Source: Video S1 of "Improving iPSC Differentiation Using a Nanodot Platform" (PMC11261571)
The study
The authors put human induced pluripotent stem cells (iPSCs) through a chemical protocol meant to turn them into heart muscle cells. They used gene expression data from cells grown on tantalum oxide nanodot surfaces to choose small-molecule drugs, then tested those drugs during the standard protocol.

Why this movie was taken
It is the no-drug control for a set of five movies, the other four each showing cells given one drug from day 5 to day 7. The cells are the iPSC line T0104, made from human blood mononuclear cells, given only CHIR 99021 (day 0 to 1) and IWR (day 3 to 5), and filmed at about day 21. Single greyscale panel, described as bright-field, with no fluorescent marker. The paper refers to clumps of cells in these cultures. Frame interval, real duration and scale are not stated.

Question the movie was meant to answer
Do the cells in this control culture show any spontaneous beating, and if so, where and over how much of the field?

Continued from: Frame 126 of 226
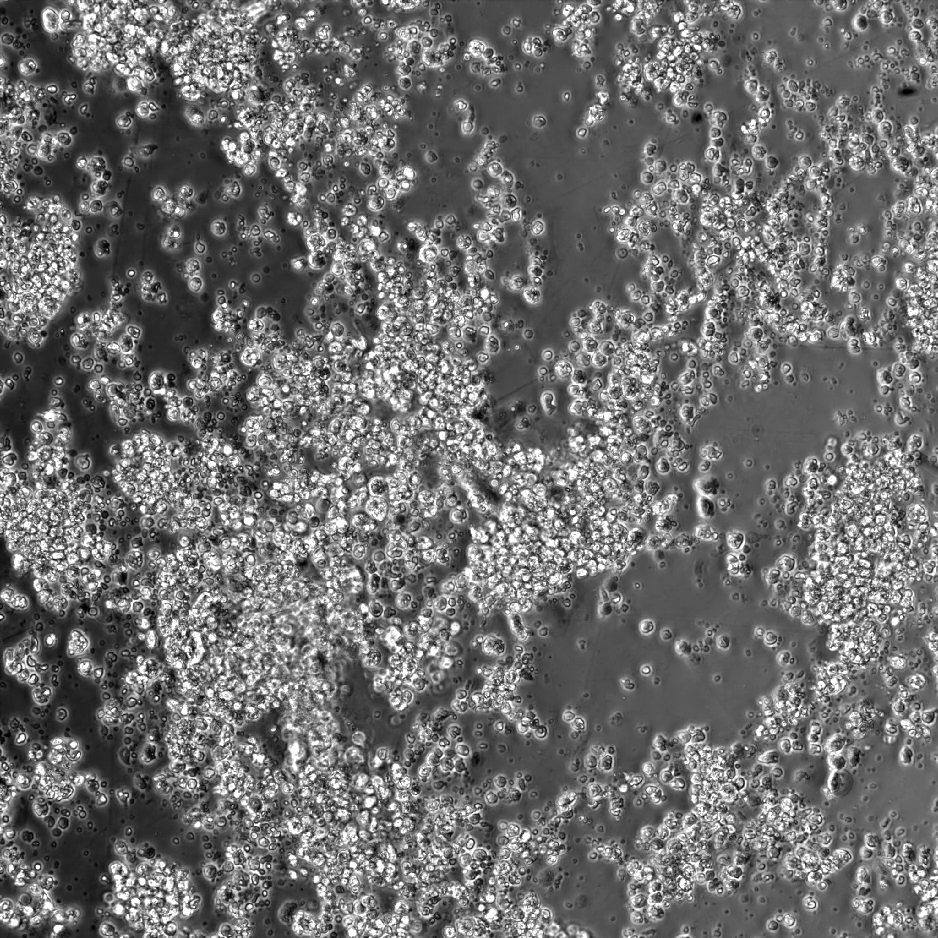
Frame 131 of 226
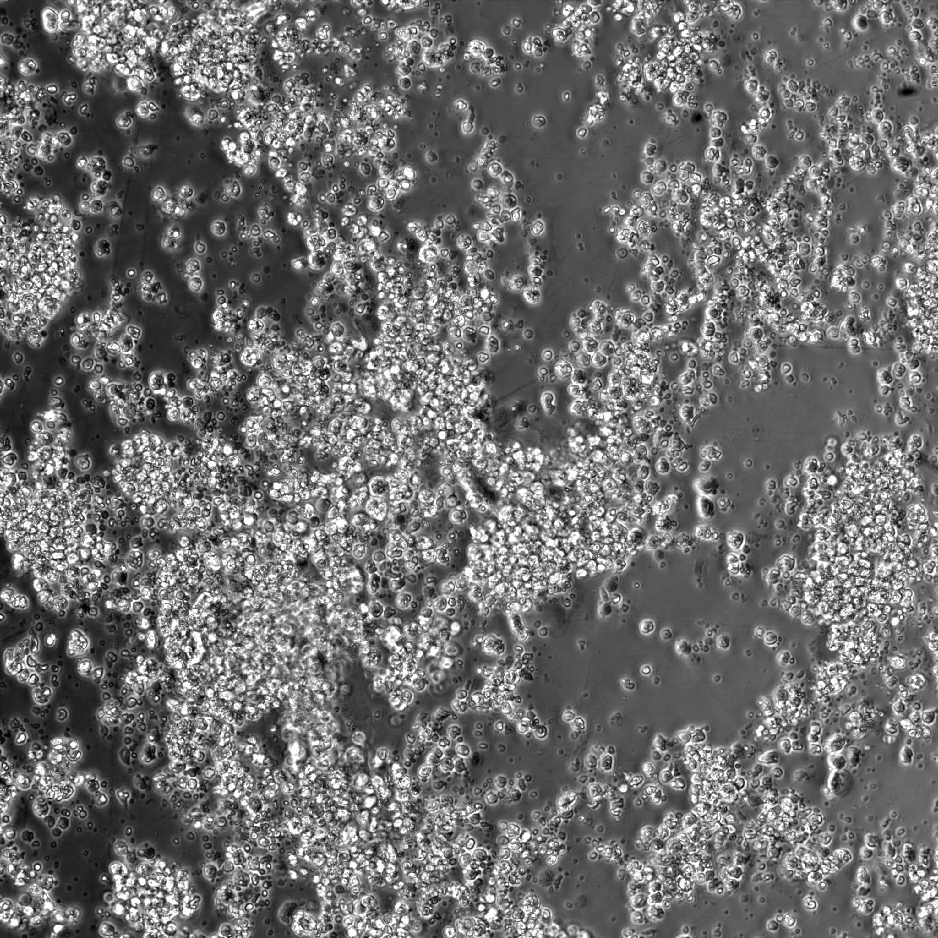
Both sites contract again, and this time almost together. The edge clump starts to move at about frame 129 and the tissue around the central strand about a frame later, roughly 72 frames after its beat at frame 57. By frame 131 both have covered more than half of their path: the cells across the cleft are drawn toward the strand's upper end, the upper clump is drawn in from the other side, and the edge clump's cells are displaced toward the inside of the field as before.

A second fast shortening at each site, with the same direction of pull, strengthens the case for small groups of cardiomyocytes reaching threshold spontaneously. The near-coincidence does not show coupling: the previous contractions began about 19 frames apart, the edge interval is about 91 frames against 72 at the centre, and the tissue between the sites stays still. Two clocks of different period meeting by chance is the simpler reading. Regular firing would bring the next central beat near frame 202.

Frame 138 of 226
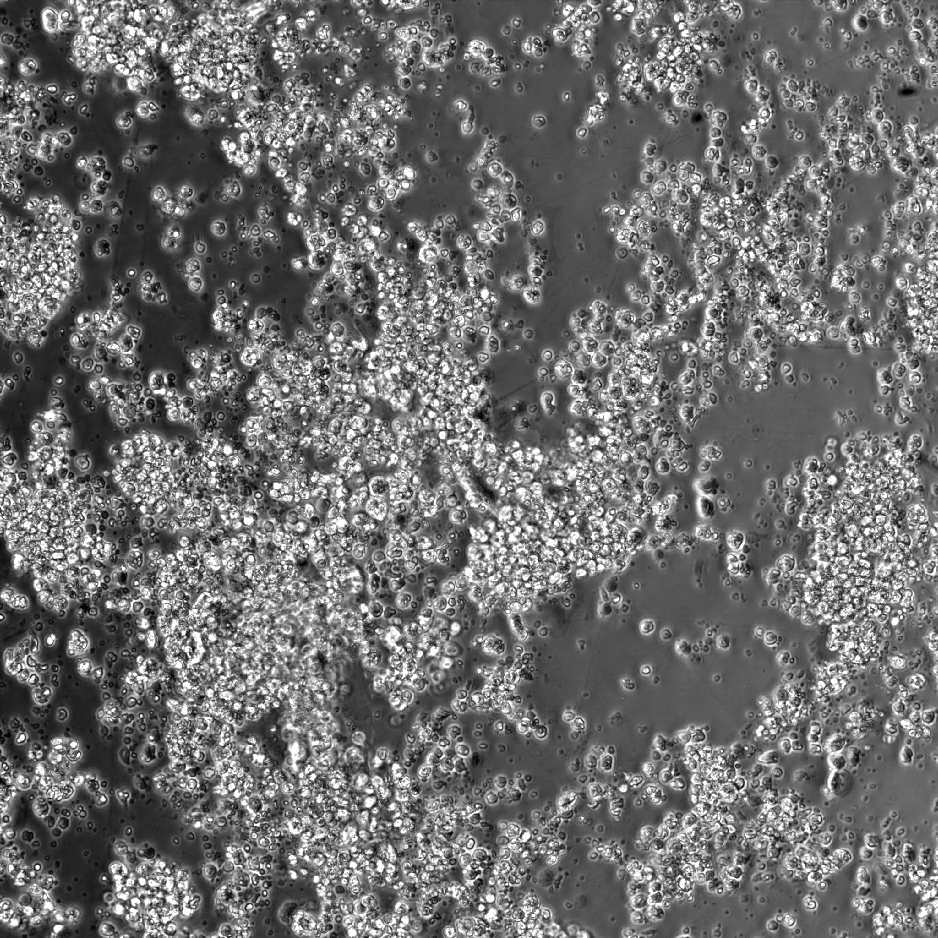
Both sites finish shortening and hold. The tissue around the central strand, about two thirds to three quarters of the way at frame 131, reaches its furthest point by about frames 136 to 138. The cells across the cleft have then been pulled roughly half a rounded cell's width toward the strand's upper end, and the cleft is short and sharply outlined. The edge clump also comes to its furthest point and stays there. Neither has begun to relax clearly by frame 138.

The displacement matches that of the first central beat almost exactly in size and direction, as expected if the same cells pull against the same attachments each time. Such a repeat makes a slip very unlikely. The held phase probably means that calcium is still raised and crossbridges are still cycling, although stiff matrix and heaped cells could also round off the peak; neither is measured. Other clumps and loose cells do not move with them.

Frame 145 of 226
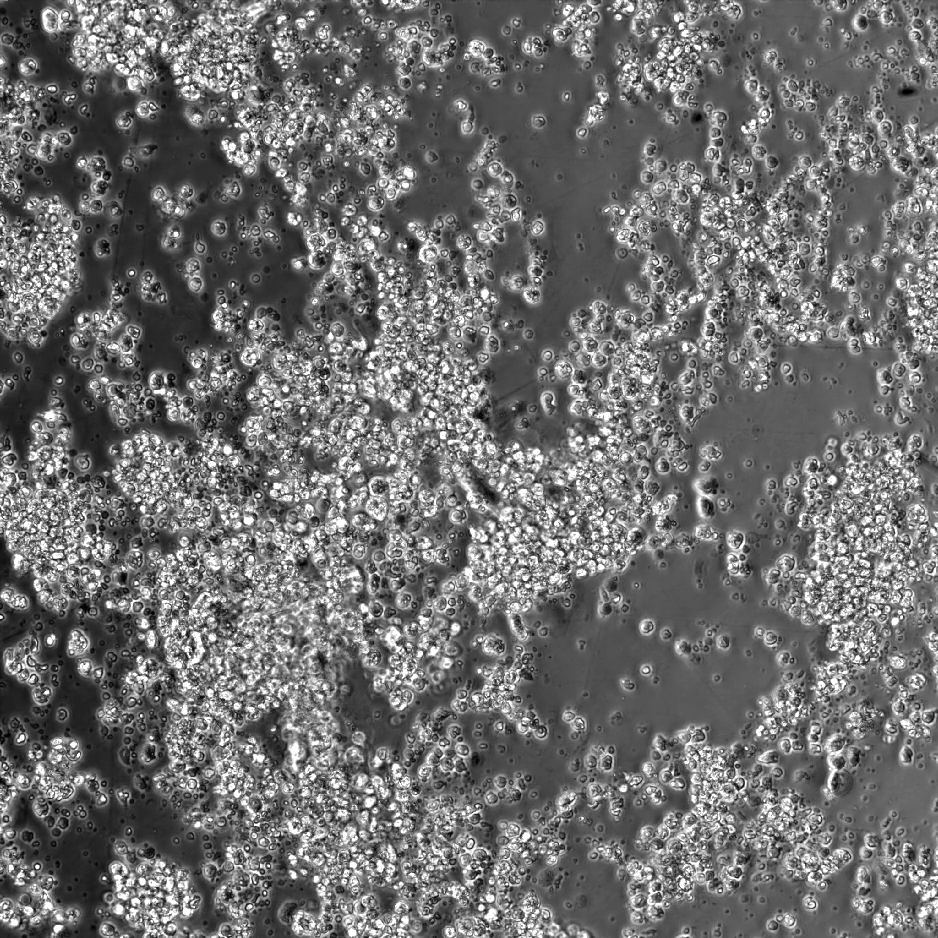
Both sites begin to relax. The tissue around the central strand stays near its furthest point until about frame 141. The clumps then start to ease apart, and by frame 145 about two thirds to four fifths of the displacement remains. The edge clump behaves almost identically, starting its return at about frame 142. Other clumps and loose single cells stay in place.

Relaxation starts about 12 frames after shortening began, much as in the first central beat, so the length of the held phase is a reproducible property of this tissue. In cardiomyocytes generally it follows the action potential and the calcium transient, so a steady duration would fit a stereotyped electrical event; neither is imaged here. The two sites, which kept different times before, are running in step during this beat because they started within a frame of each other and their contractions last about equally long.

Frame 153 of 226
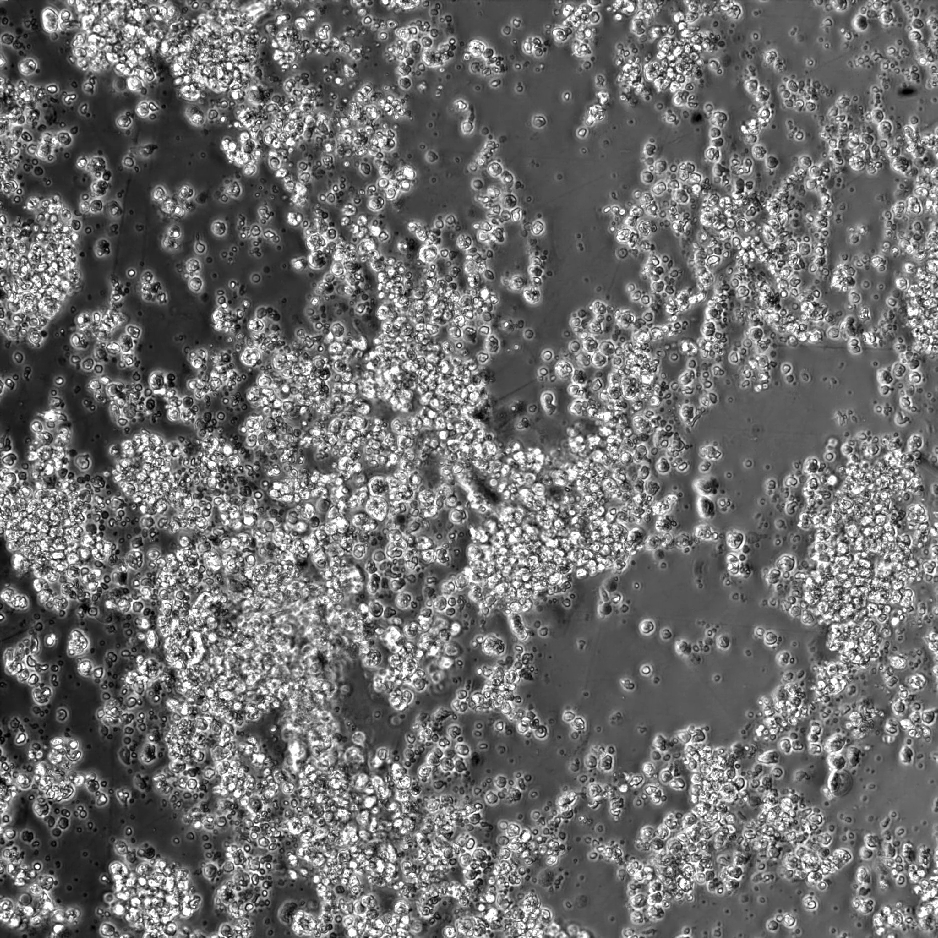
Both sites continue to relax. Around the central strand the displacement falls from about two thirds to four fifths of its peak at frame 145 to somewhat under half at frame 153, as the clumps ease back from the strand and the cleft lengthens. The edge clump follows a similar course. The return is slow and unfinished, with no new contraction at either site.

The stepped return seen after the first beat appears again: the cells across the cleft recover one component of their movement early, and then linger before finishing. Its recurrence makes it a property of the tissue, probably uneven unloading by different contractile cells or delayed recoil of matrix and of the passive cells heaped on top. Fine changes in shading at the cleft near frames 150 to 151 coincide with a small change across the whole field, so they are not contraction. Other clumps and loose cells stay still.

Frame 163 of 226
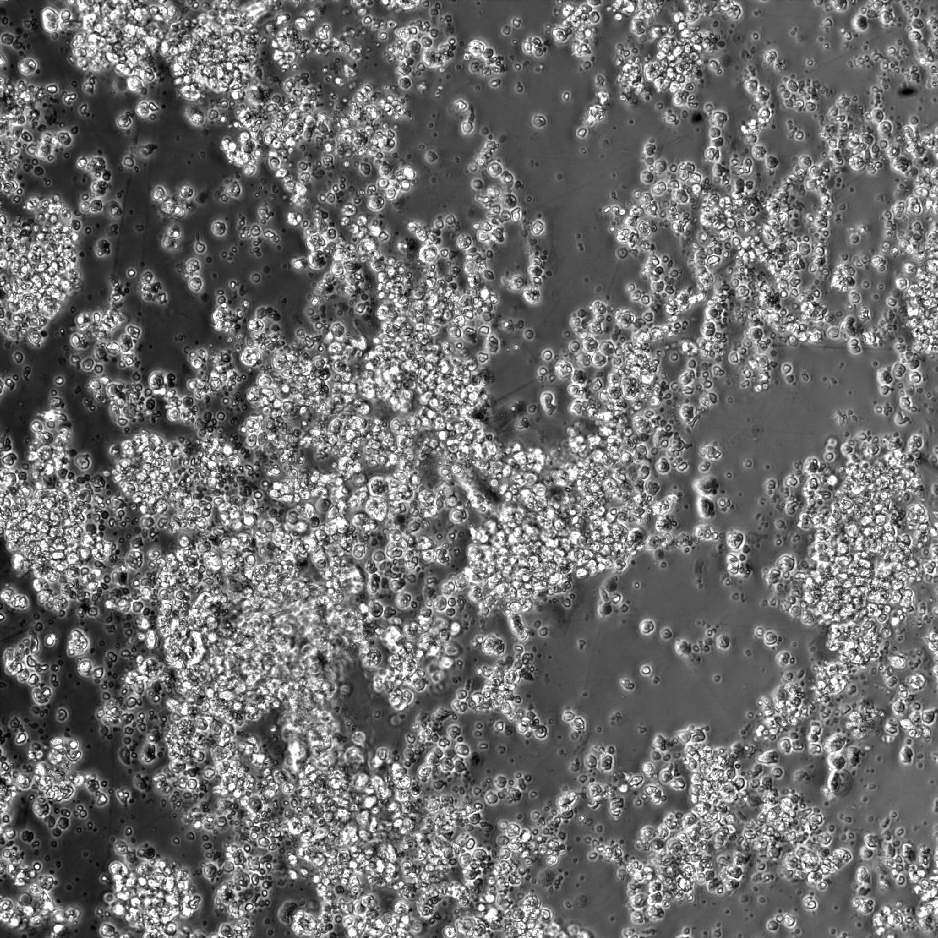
Both sites complete their relaxation. Around the central strand the remaining displacement, somewhat under half of the peak at frame 153, is nearly gone by about frame 160, and the clumps on both sides are back where they rested before frame 130. The edge clump returns to rest at about frame 163. No new contraction begins.

The central cycle again takes about 30 frames from first shortening to return, and the edge cycle slightly longer, so in both patches contraction occupies a substantial part of the interval between beats. Two complete central cycles with the same shape, size and duration favour cardiomyocytes firing stereotyped beats over any passive movement of the clumps, although no marker confirms this. The slow tail probably combines falling muscle force with elastic recoil of matrix and overlying cells. If the central source is regular, it now has a pause of about 40 frames ahead. Other clumps remain still.

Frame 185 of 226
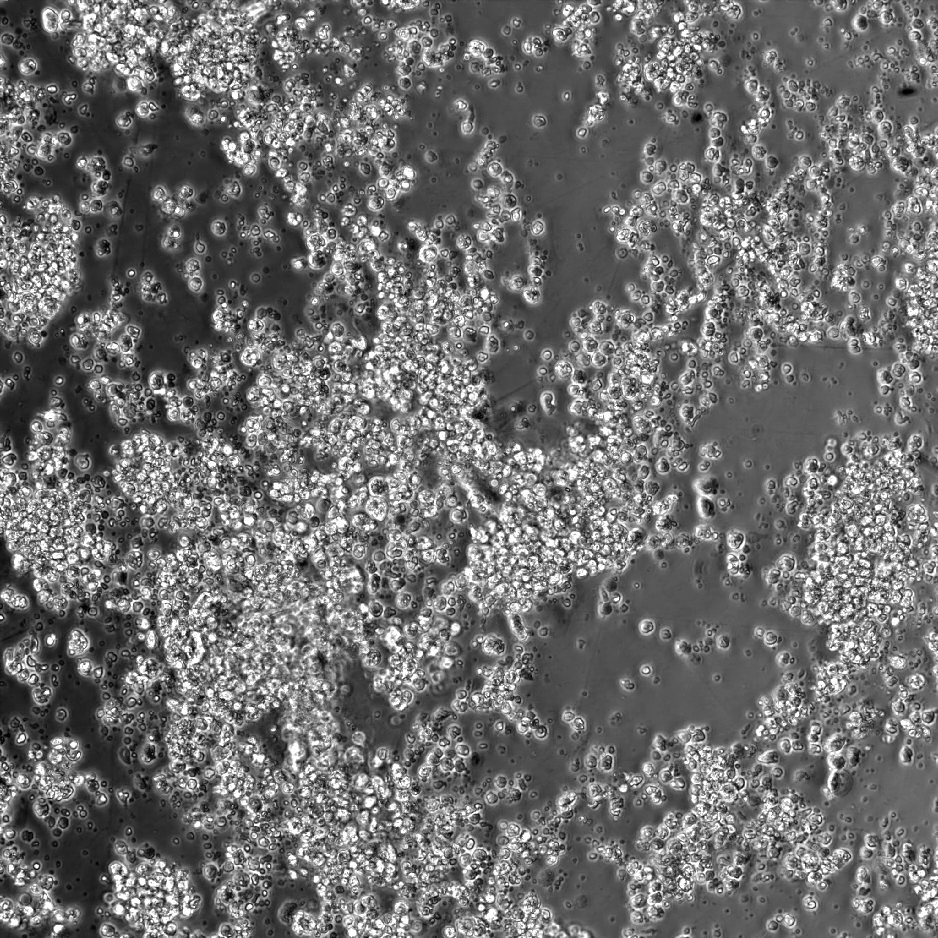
Both contractile sites rest through frame 185. The strand and its cleft keep their arrangement, the rounded cells on both adjoining clumps hold their places, and the edge clump does not move. Each earlier beat displaced cells for about 30 frames, so another of that size could not have been missed.

The broad heap of cells on the other side of the upper clump is just as still, as it was during both central beats. It therefore gives no sign of a further beating site, although quiescent or weak cardiomyocytes could lie beneath.

Both sites are now roughly 55 frames past their last onset, still within the 72 frames that separated the last two central beats and the 91 that separated those at the edge. If cardiomyocytes drive them, pacemaker cells are probably still depolarising slowly toward threshold, which is not measured here. A central contraction near frame 200 would support a slow, fairly steady rhythm.

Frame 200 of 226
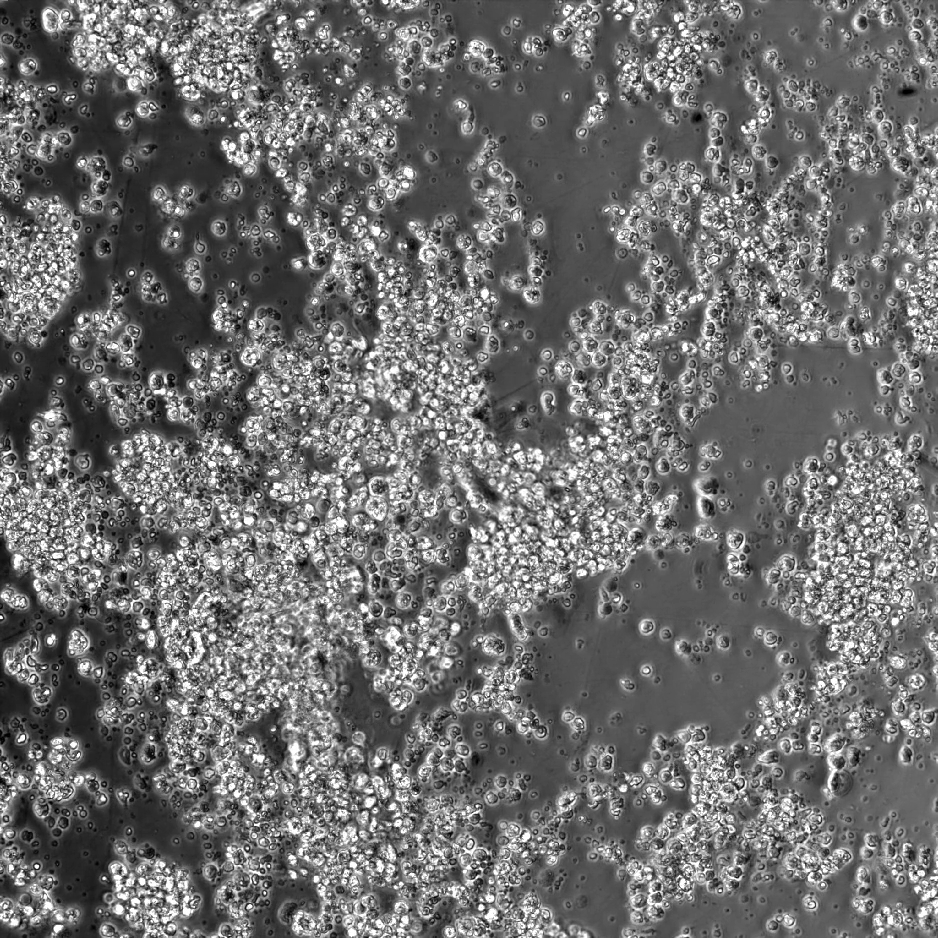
The tissue around the central strand starts a third contraction. It rests to about frame 199, and at frame 200 it has already covered a quarter to nearly half of its usual path. The movement is strongest in the cells across the cleft from the strand, which are drawn toward the strand's upper end, while the upper clump has only begun to follow from its side.

The onset comes about 70 frames after the previous one, against 72 before that, so this patch is firing slowly but steadily, as expected of a small group of cardiomyocytes driven by one pacemaker. Within one frame, shortening is greatest next to the strand and weaker farther out. That fits a source beside the strand that drags its neighbours, although the spread is too quick to show a travelling wave. The edge clump stays at rest, so the near-coincidence of the last beat is not repeated, which supports two independent sources. Other clumps and loose cells stay still.

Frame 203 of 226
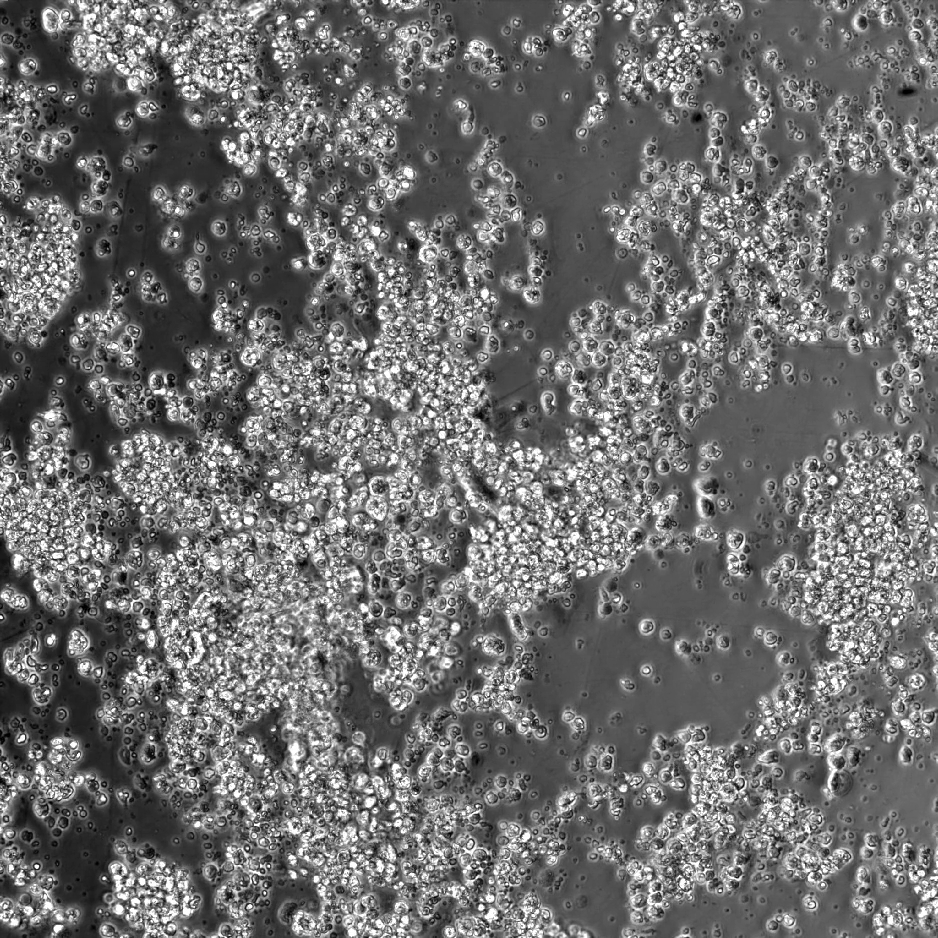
The tissue around the central strand is still shortening. Between frames 200 and 203 its displacement rises from a quarter to nearly half of the usual path to about four fifths or more, as the cells across the cleft are drawn toward the strand's upper end and the upper clump follows from the other side. The cleft becomes shorter and more sharply outlined. There is no sign of relaxation yet.

The course matches the first few frames of the two earlier beats, in speed as well as direction, so this is a third full contraction and not a weak or partial one. A similar shortening each time suggests that the same cells are recruited on every beat, probably because they are electrically coupled to one another, though coupling is not imaged. Slight softening of some cells fits tissue tilting or lifting under tension. The edge clump and the other clumps do not move.

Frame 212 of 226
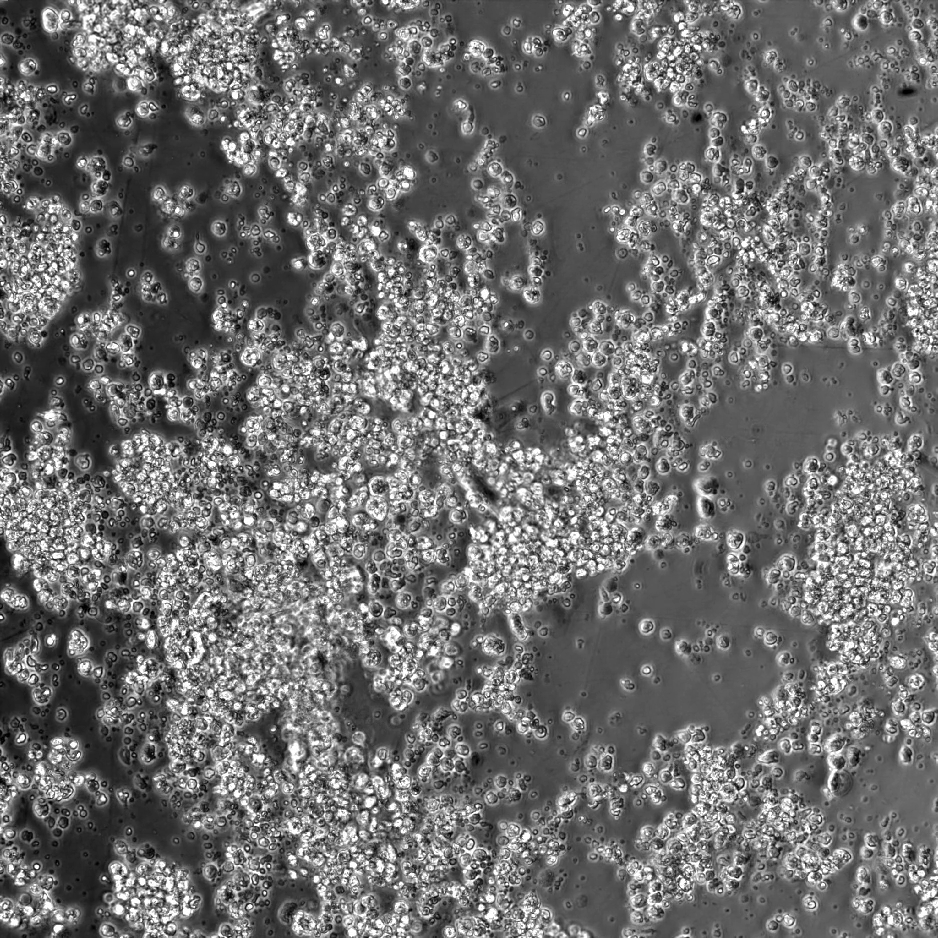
The tissue around the central strand reaches and holds its third contraction, then begins to let go. The displacement is close to its peak from about frame 203 to 211, the same size as in the two earlier beats, and by frame 212 the clumps have just started to ease apart. The cells across the cleft are again pulled about half a rounded cell's width toward the strand's upper end. Relaxation starts about 12 frames after onset, as before.

Three central onsets about 72 and 70 frames apart, with the same amplitude, now support a slow, steady pacemaker in this patch. At frame 212 the edge clump begins to contract again, about 83 frames after its previous onset and 12 frames after the central one. The edge fired ahead of the centre at first, then almost with it, and now behind it. A fixed conduction delay would not do that, so the two sites probably have separate pacemakers and no working electrical connection.

